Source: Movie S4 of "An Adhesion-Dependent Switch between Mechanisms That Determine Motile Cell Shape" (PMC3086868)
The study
The authors culture epithelial keratocytes from the scales of a Central American cichlid (Hypsophrys nicaraguensis) and plate them on glass coated with PLL-PEG carrying different amounts of the integrin-binding peptide RGD, which sets how strongly cells can attach. They ask how adhesion strength and myosin contraction bear on the shape and movement of crawling cells.

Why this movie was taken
To follow one live cell on a micro-patterned surface, rather than compare separate cells on uniform coatings. Phase contrast, single panel, no drug treatment described and no fluorescent marker shown. The light region was stamped with an intermediate RGD-polymer concentration; the dark region was back-filled with a lower one. The methods describe 50 µm stripes. Playback is 30× real time; the methods give 5 s between frames for edge-dynamics imaging, but the interval of this file is not stated. No clock or scale bar is visible in the frames supplied.

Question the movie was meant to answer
Does an individual cell's shape, size or movement change when the adhesiveness beneath it changes, and if so, when relative to meeting the boundary?

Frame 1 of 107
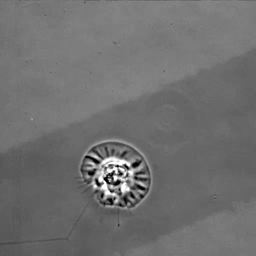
This is a single fish keratocyte, an epithelial cell that crawls by pushing out a thin, actin-rich lamellipodium while carrying a thick cell body with the nucleus and organelles. In keratocytes generally, actin polymerises against the front membrane, integrins bound to RGD let the network grip the glass, and myosin II contracts at the rear and sides, helping to detach the back. Membrane tension couples front to rear. The experiment changes only the grip: the cell can pass from the low-RGD stripe to one with more RGD, serving as its own control.

The cell now lies wholly on the low-RGD stripe, with its front short of the boundary. It is compact and nearly round, about 25 µm across if the stripe is 50 µm wide, and lamellipodium wraps most of the cell body instead of spreading into a wide fan. Radial dark bands cross the lamella, probably folds or ridges in a weakly attached sheet. The cell is nevertheless polarised: its smooth, broad margin faces the boundary, while thin retraction fibres trail from the opposite side. One long, kinked fibre suggests that it has already crawled and perhaps turned, still held at a few adhesive points. Speed cannot be judged from one frame.

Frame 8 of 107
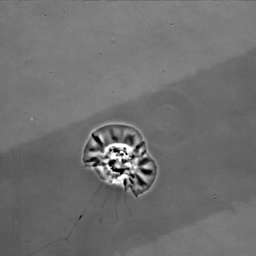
The cell is withdrawing lamella from its rear while the front keeps advancing, so it becomes more strongly polarised while still wholly on low RGD. The rear sheet peels back first on one side, then along most of the back, leaving the cell body almost at the margin. Myosin-driven contraction of a weakly held rear probably does this, though membrane tension from the pushing front could contribute. The front moves about a quarter of a cell diameter toward the boundary and the cell body follows.

Protrusion is not uniform: a notch opens on one flank and persists, splitting the lamella into two lobes with fewer, coarser folds. Locally failed adhesion or stalled actin growth could produce it. Fresh retraction fibres fan from the rear; the long fibre's kink stays fixed while its far segment swings, so that bend is a real anchor.

This reshaping precedes contact with the boundary, so higher RGD cannot explain it.

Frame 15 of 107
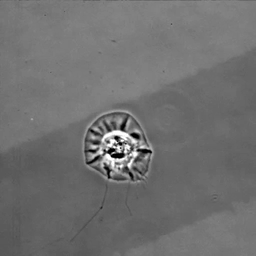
The cell keeps crawling toward the boundary while evening out its lamella. The front and cell body each advance about a fifth of a cell diameter, and the nearest front margin now lies just short of the higher-RGD stripe. The flank first ruffles around the notch. The notch then closes, leaving a nearly straight edge down to a pointed corner, and the lobe behind that corner shrinks back onto short retraction fibres. Renewed protrusion may have filled the gap, but rear contraction pulling the edge taut between adhesions is as plausible.

The mid-rear margin lags the cell body, so a strip of thin lamella reappears behind it. The strong polarity noted earlier was therefore transient, as rear release and body movement alternate.

The rear fibres thin from several to two. The long one now bends at the old tip of a shorter neighbour, suggesting that they merged at that adhesive site, while its far segment fades beyond the earlier anchor. These shape changes still precede any clear crossing.

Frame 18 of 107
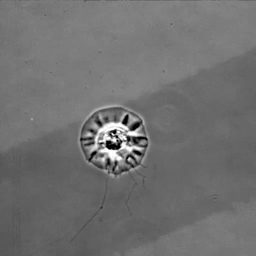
The cell's leading margin has just reached, and slightly overlaps, the higher-RGD stripe on the side facing it, while most of the cell remains on low RGD. Front, cell body and mid-rear all advance by roughly a tenth of a cell diameter, while the lagging rear corner draws in further: the cell becomes almost circular without yet spreading into a fan.

The flank above the pointed corner bulges outward, replacing the taut edge with a convex one. This favours renewed actin-driven protrusion there over simple tightening. The folds just behind the front become fainter, perhaps because that sheet lies flatter, but this begins before clear overlap and cannot be credited to stronger grip.

The rear withdraws onto new, short fibres. One longer fibre, already bent farther from the cell, suddenly gains a second, sharper bend at the tip of a shorter neighbour, strengthening the idea that retraction fibres merge at surviving adhesive sites. The outermost fibre is kinked as well. This is the baseline at first contact.

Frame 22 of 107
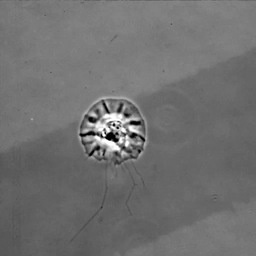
The cell carries its leading sector onto the higher-RGD stripe, but its cell body and rear remain on low RGD and it does not yet spread. The front advances about an eighth of a cell diameter and the rear withdraws slightly further, so rear release still keeps pace with protrusion and the cell remains compact.

The rear loses its rounded outline in steps: one side flattens, then a ragged margin forms with small tags at the fibre roots. Myosin contraction pulling membrane between the last adhesive points would produce this, although front-driven tension could contribute.

Fold-like bands return behind the front after it has overlapped the stripe, so the earlier fading was not lasting flattening, and stronger grip has not yet removed them.

The longest fibre gains a second fixed bend near the cell, and its neighbour keeps the bend it took at first contact, so those sites are holding. The outermost fibre, kinked until now, largely straightens; its attachment at that bend probably let go, so some of these anchors are short-lived.

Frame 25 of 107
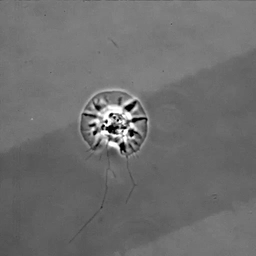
The cell is now releasing the middle of its rear faster than the flanks, which turns the ragged back into a notch between two corners. The sheet behind the cell body holds at first, then its centre pulls away until the cell body nearly forms the margin, while both corners cling by fans of short retraction fibres. Myosin contraction pulling in a rear held mainly at its corners would explain this, though tension from the front may help.

The front and cell body each advance about an eighth of a cell diameter, so roughly the leading quarter now lies on higher RGD. Width barely changes: stronger grip has not yet produced a fan. The fold-like bands nearest the front shorten, leaving a smoother rim, but similar fading reversed earlier.

The longest fibre and a short neighbour now share one stem that forks, direct support for fibre merging. The outermost rear fibre disappears, and the neighbouring one loses its distal segment; both probably detached or merged.

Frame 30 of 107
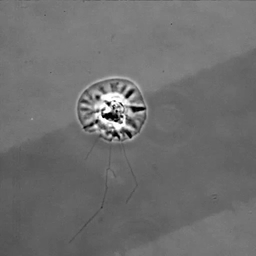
The cell keeps crawling as a compact disc, and it now straddles the boundary: roughly its leading half grips higher RGD, with the cell body near the transition. Front and cell body advance together by about a fifth of a diameter, a pace similar to before. Width barely grows, so stronger grip under the front has not yet produced a fan or a clear speed-up.

The rear notch closes. Both corners withdraw while its middle lags, and a ruffled sheet fills in behind the cell body, turning the back convex. Slack membrane or weak local protrusion could supply the sheet, with contraction and membrane tension drawing in the corners. The two-cornered rear was thus another transient phase of stepwise release.

Short fold-like bands reappear behind the front, so the smoother rim also did not last. The darkest bands reaching the margin now lie on the low-RGD flanks, perhaps a sign of poorer attachment there.

One short rear fibre disappears. The long fibre's fork stays in place, but it need not be an adhesion itself: two taut fibres zipped part-way together would also meet at a stationary junction, balanced between their anchors.

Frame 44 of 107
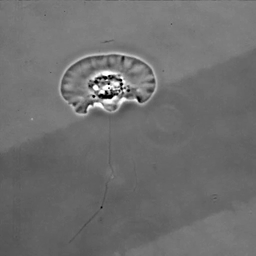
The cell now spreads sideways into a fan, the first sustained shape change since it met the boundary. Widening becomes clear once about two thirds of the cell has crossed. The cell then grows steadily wider by about 40% without lengthening, gains nearly a quarter in spread area, and ends almost wholly on higher RGD, with only part of the rear and one flank still over low RGD. Firmer integrin grip probably lets actin polymerisation extend the flanks instead of slipping backward, though one crossing cannot exclude spontaneous spreading. Its coarse folds fade almost everywhere, and the halo around the cell body shrinks as its granules spread, so lamella and body are probably flattening. Membrane stored in folds may supply the wider sheet.

The cell does not speed up; front and body slow by about 40% late on, while it is widening. Its rear centre withdraws first, then the margin becomes scalloped between lagging corners and a middle lobe on the surviving long fibre. Contraction against uneven, stronger adhesions could do this. Both side fibres detach.

The long fibre's fork disappears in one step, and the fibre then bends at the short branch's tip. The two fibres probably finished merging down to that adhesive end.

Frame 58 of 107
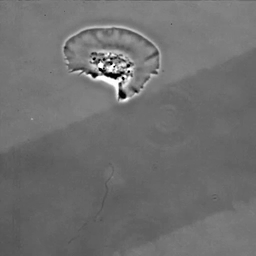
The cell now pulls its last low-RGD contacts free and carries on as a fan on higher RGD, with only its tail tip near the boundary. The long retraction fibre separates early, leaving a wavy, slack length anchored behind, so it had been under tension.

The rear then releases unevenly. One side withdraws to the cell body, while the middle lobe broadens and merges with the opposite corner. Its hind edge stays almost still as the front advances, then the lobe narrows to a pointed, thick tail late on. Myosin contraction against stronger adhesions probably causes this, with membrane tension helping. Short spikes along both flanks suggest that membrane is retracting between surviving grip sites.

The fan widens slightly more, then returns to roughly its starting width, so widening has levelled off, although spread area still creeps up by about a tenth, partly in the drawn-out tail. The front keeps moving without a clear speed-up, while the cell body lags and tilts toward the trailing side. One lopsided rear cannot show whether adhesion caused the asymmetry.

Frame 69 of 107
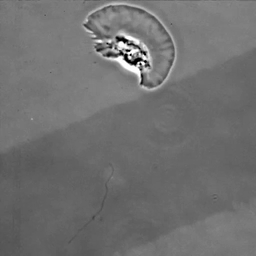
The cell now turns, rotating its fan toward the side that carried the tail, while remaining on higher RGD. It converts that flank from a retracting margin into a leading one: the spikes vanish from its hind part first, then the whole edge bulges outward and becomes smooth. Renewed actin polymerisation probably drives this, while the opposite flank withdraws onto a row of spikes. The earlier lopsided rear may have biased the turn, but the tail also moves forward, so it is not a fixed pivot.

At the opposite rear corner, lamella is drawn into a point, collapses into a thick tag on a thin fibre, then reopens as a small ruffled lobe, consistent with contraction followed by local release.

The cell body elongates across the new direction of travel. The fan's width hardly changes, so its spread shape survives turning. The inner lobe skirts the boundary without clearly re-entering low RGD; one turn cannot show that the boundary guides it.

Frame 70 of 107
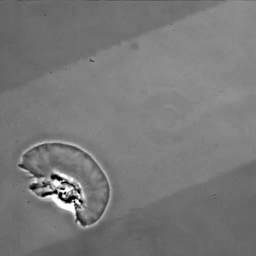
The cell continues its turn across higher RGD with almost no change in shape. The stage was recentred here, so the large displacement is not crawling, and the abandoned retraction fibre has left the view rather than detached. Measured against the boundary and substrate debris, the front advances by only a few percent of a cell diameter, with its broad, smooth margin intact.

The small changes lie at the rear. The inner corner, rounded before, becomes thicker and more ragged with a short tag, while the opposite ruffled lobe darkens at its tip and stands out more clearly. Both fit continued myosin contraction drawing membrane toward a few remaining grips, although such small changes may not last.

The new view brings in the far side of the stripe, where a second boundary separates it from lower RGD. The cell faces that boundary only obliquely, roughly 30° off the stripe's long axis and far from head-on, so an early test of whether the fan reverses on weaker grip is not assured. For now it remains a fan on higher RGD.

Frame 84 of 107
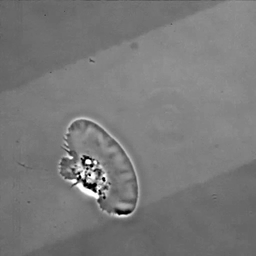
The cell completes its turn and now crawls parallel to the stripe, still as a fan on higher RGD. Its axis rotates by roughly 15°, so it faces only slightly across the stripe. The front advances steadily by over a quarter of a fan width, while the outer corner swings in much farther. The outer flank shortens onto a row of spikes, and a thin fibre left at the corner's old position marks where it let go. Rear contraction, with continued actin-driven protrusion at the front, would explain this.

The rear sheet first fills in to a straight back, engulfing the ruffled lobe, then a notch isolates a rounded lobe again, so release is still stepwise.

The inner tip slides along the original boundary, at most slightly overlapping it, and late on a thick, dark fold builds there. Weaker grip could let the sheet buckle, but so could compression on the inside of the turn. Fold-like bands also sharpen behind the nearby front, although most of that front remains on higher RGD.

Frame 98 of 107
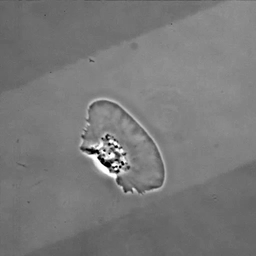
The cell pulls its inner flank clear of the original boundary and carries on as a fan entirely on higher RGD. It moves nearly a third of a fan width. Its axis barely rotates, but its path, which had run parallel to the stripe, now swings about 20° away from that boundary. Travel therefore comes into line with the direction the front already faced; release of the inner flank may have allowed this.

The thick fold at the inner tip first persists as the flank behind it draws in, then shrinks as the flank retracts onto a row of spikes, and is gone late on. The fold-like bands behind the front also fade. Regained grip could flatten the sheet, but so could easing compression now that the turn has ended, since release and departure from the boundary overlap.

The rear lobe collapses into thick tags, reopens as a small knob, and is drawn again into a dark point. Myosin contraction against stubborn adhesions probably drives this repeated pull-and-release, yet the fan's width barely changes: local rear instability continues within a stable overall shape.

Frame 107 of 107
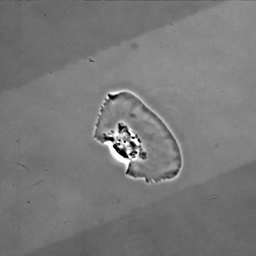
The cell keeps crawling as a fan wholly on higher RGD, moving forward by about a sixth of its width while that width barely changes. Protrusion and rear release therefore stay balanced overall, although each rear corner releases in steps. On the outer side, the dark point swells into a ruffled knob, shrinks to a thin spike and is drawn in, leaving a short corner. The inner flank retracts onto thin fibres, rounds into a small lobe, then tightens into a thick-edged point. Myosin contraction pulling on a few surviving adhesions probably drives both cycles.

At the end, a thick fold appears at the outer tip, well inside the higher-RGD stripe. This weakens the idea that the earlier fold at the inner tip needed weaker grip; local contraction or compression could suffice.

The fan formed after the cell had begun crossing and outlasted a turn, without a clear speed-up. The cell never fully returns to low RGD, so reversibility remains untested.

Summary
A keratocyte crawls by polymerising actin at its front, gripping RGD through integrins and, probably, pulling its rear free with myosin contraction. Frame intervals are unstated; at the methods' 5 s, the movie lasts about 9 minutes.

On low RGD (frames 1–15) this cell was compact, folded and already polarised, leaving retraction fibres. Its front reached higher RGD near frame 18 (about 1.4 min) and it stayed roughly round while about half crossed by frame 30 (2.4 min). It then widened by about 40% into a fan, with its coarse folds fading, by frame 44 (3.6 min). It pulled its last low-RGD contacts free by frame 58 (4.8 min), dragging a lopsided tail, and turned toward the tail side by frame 69 (5.7 min). After the stage was recentred at frame 70, it completed the turn, ran parallel to the boundary with its inner tip alongside it, then moved obliquely away to frame 107, keeping its fan while its rear corners repeatedly stuck and released.

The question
The movie answers partly. Shape changed clearly: the length-to-width ratio was about 1.1 during frames 18–30 and 1.8 by frame 44, and it stayed between about 1.6 and 1.9 thereafter. Before contact the cell elongated only briefly, to about 1.5. The change came after contact: widening was clear by frames 33–34, with about two thirds of the cell across, roughly a minute after first touch. Size rose too: spread area was nearly a quarter larger by frame 44 and about 45% larger at the end than during early crossing. Speed showed no lasting change. Averaged over 7 or more frames it ranged over about 6–11 µm/min (taking 50 µm stripes and 5 s frames); the cell slowed by about 40% while widening and then recovered, but it was equally slow for a spell before contact. Direction changed: one main turn, then a smaller swing in its path. In the study's companion movies, a cell on uniform low RGD stays blunt and banded throughout, and one on uniform intermediate RGD stays a fan. This supports adhesion as the cause, but one crossing without full return to low RGD cannot exclude spontaneous spreading or establish reversibility.

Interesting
1. Coarse lamellar folds faded as the cell widened (frames 30–44). Folds may store membrane that firmer grip lets the cell spread out; other epithelial cells draw on membrane reservoirs as they spread [PMC3728925]. The fading is clear; the storage role is a guess. Folds later reappeared locally at the edge, as they also do at the tips of the uniform-RGD fan, so weak grip is not needed for every fold. Membrane dye, height imaging and tether-pulling for tension would test it.

2. Rear corners repeatedly tightened into points, reopened as lobes and tightened again (frames 69–107), while width stayed nearly constant. This suggests local contraction and adhesion rupture buffered by the rest of the cell. I am confident of the cycles, less of the mechanism. Imaging myosin and adhesions, with traction forces and blebbistatin, would test it.

3. The cell turned toward the flank that left low RGD last and carried the tail (frames 58–69). Oblique crossing may create unequal rear grip that steers it. Confidence is low from one turn: keratocytes often begin turning without any pattern, and a model reproduces turning from contraction without complex adhesion dynamics [PMC5705165]. Many crossings at controlled angles, including mirror-image approaches and uniform surfaces, would test it.

